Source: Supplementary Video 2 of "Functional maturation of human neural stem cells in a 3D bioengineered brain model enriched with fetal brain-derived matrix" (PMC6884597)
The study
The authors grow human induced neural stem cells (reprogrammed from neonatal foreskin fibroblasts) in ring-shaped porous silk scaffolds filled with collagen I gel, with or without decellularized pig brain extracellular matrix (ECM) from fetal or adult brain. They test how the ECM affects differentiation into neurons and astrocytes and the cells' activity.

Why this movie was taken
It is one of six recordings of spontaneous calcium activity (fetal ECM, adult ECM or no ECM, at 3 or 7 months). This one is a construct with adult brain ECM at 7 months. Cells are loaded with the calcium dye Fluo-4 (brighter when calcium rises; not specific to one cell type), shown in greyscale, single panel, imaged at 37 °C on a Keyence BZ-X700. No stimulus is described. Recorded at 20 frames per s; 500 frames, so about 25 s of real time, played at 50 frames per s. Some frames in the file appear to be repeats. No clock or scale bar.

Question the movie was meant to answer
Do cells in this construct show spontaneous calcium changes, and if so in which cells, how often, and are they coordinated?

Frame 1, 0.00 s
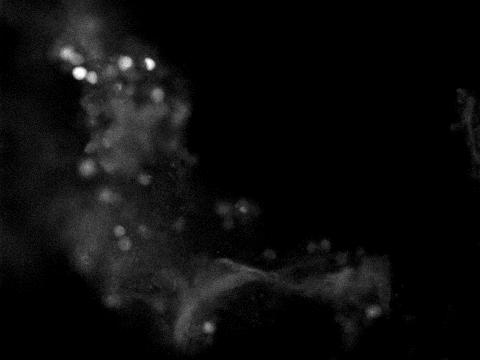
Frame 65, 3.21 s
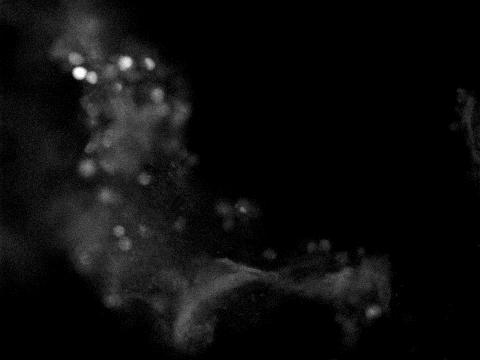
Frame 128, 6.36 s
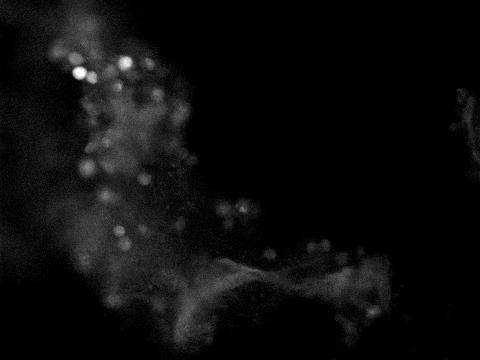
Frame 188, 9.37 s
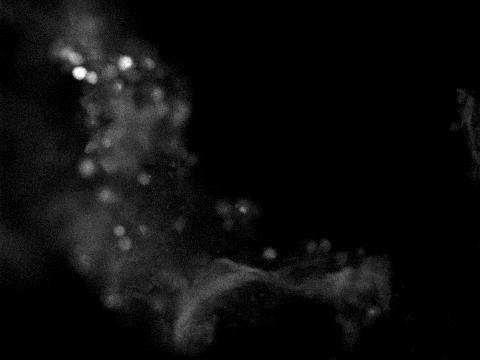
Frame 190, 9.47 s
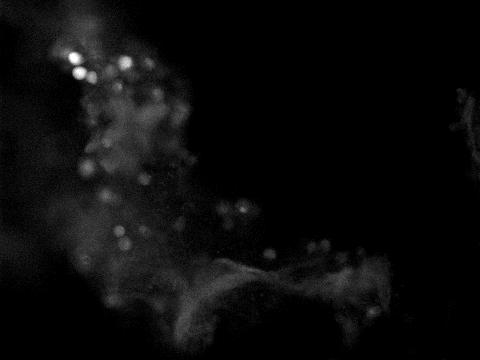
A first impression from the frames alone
The larger cell changes timing partner from one cell to another around 8 to 10 s. Frames: the larger cell and the isolated soma fire one for one for about thirteen beats until 8.3 s, then separate. The right-side soma, silent from about 3 to 7.7 s, matches the larger cell on most beats from 9.5 s, slips near 22 s, realigns, and fires alone at 24.8 s. Inference: weak selective synapses or a shared input that reroutes could do this. Independent cells with similar periods could also drift into and out of step, and these pairs were picked from many.

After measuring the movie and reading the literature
Cells fall into step; partner switch not established
One flashing cell does match first one neighbour and then another, but the second match fits chance once time jumps in the video are allowed for, while the first may be a real link.

Several cells in this 7-month adult-ECM construct beat every 0.6-0.8 s. The first reader's timing is largely right: 13 of 13 larger-cell beats to frame 166 match the isolated soma within 2.6 frames, and from frame 193, 17 of 22 match the right-side soma within 2.5 frames.

What speaks against a chance reading comes first. Corrected for choosing among pairs of five cells, the early match has p=0.02-0.03 at 2.6 frames and 0.000-0.007 at 1.6 frames, although 0.07-0.13 at 3.6 frames. In the main movie 5 of 37 phase tests pass 0.05, more than expected. The fetal movie has 6 ordered pairs with runs of ten or more beats, against 1.9 in surrogates (p=0.02; clock uncorrected). Some cells may therefore be linked.

Other tests leave the early pair open. Its mean periods are equal, 13.54 and 13.51 frames. Long beats in one do not clearly accompany long beats in the other (11 intervals, r=0.18). Starting from alignment, shuffled intervals remain as tight with p=0.09-0.20, and unconnected simulated pairs give a run this long in 3-6%.

A partner switch also needs the late match, and that is weak. It lies where the file's clock is uneven: 156 of 500 frames are repeats, mostly in 187-337 and 392-470, and in one step at 217->218 four of four decaying cells lose 6-10 frames' worth of decay. Every cell shares this distortion, so coincidences and shared interval changes are exaggerated. On the raw clock the pair-corrected p is 0.013; with approximate correction it is 0.07-0.10, after frame 243 it is 0.15-0.17, and at the tighter tolerance 0.55-0.61. The phase drifts through alignment and back rather than holding a plateau.

In the other movies, 2 of 17 fetal-ECM rhythmic cells have long runs with two or more partners (p=0.13), and 0 of 8 without ECM do. My detector found no rhythmic cells in the three 3-month movies, so they say nothing.

The paper shows rhythmic single ROIs and feature clusters (Fig 5; Supplementary Figs 3-5) but not timing between cells. Small synchronized groups among individually active human neurons are known (PMC6739638).

Seen: onsets, lags, repeats and jumps. Inferred: similar independent rhythms, with a possible early link. Untested: any synapse, gap junction or shared input. The early pair deserves a check in raw, time-stamped data; the switch itself is not established.

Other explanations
1. Early pair truly linked (synapse, gap junction or shared input), no later partner: about 30%. For: 13/13 beats, pair-corrected p 0.000-0.03 at 1.6-2.6 frames. Against: intervals do not covary clearly; conditional shuffles p=0.09-0.20; p=0.07-0.13 at the widest tolerance.
2. True rerouting to the right-side soma: about 10%. For: 17/22 beats, mostly 0-3 frames after the larger cell; single-pair p=0.04 after clock correction. Against: wandering phase, pair-corrected p 0.07-0.61 on corrected clocks.
3. File artefact alone makes all matching: about 3%. The first run contains few repeats.
4. Optical crosstalk or frame-wide brightness: below 2%. Gain removed; lags and missed beats differ between cells.

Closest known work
Nearest: PMC6739638 (opened, passages). Same: human organoid-derived networks with mostly individual calcium activity and small synchronized groups at an early stage. Differs: no pair changing partner in the passages read. What is left as new would be only the switch, which is not established here.
PMC3342170 (opened, passages): sporadic synchrony in NT2 neuron clusters and regular pacemaker-like astrocytes; intervals about 1 min.
PMC12607754 (opened, passages): carbenoxolone cuts synchronization index 0.84 to 0.06 while single cells stay active; induced, about 0.2 Hz.
PMC4740389 (abstract only): weakly coupled pacemaker model.
Searches in checks showed no such switching by title or opening.

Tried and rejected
Global interval shuffle (p<0.0002) and jitter test (p<0.001) for the late pair: rejected because shared clock distortion and regular firing inflate them. Automated cell finding missed regular cells, so main-movie cells were hand-picked. In the no-ECM movie a saturated bright region gave the top pair and was excluded. Clock-jump sizes are approximate; I varied them 0.5-1.5 times. Clock correction was not done for other movies. Power is 61% for 13 beats and 95% for 22 with simulated locking. My first draft understated the evidence for the early pair; a check changed that.

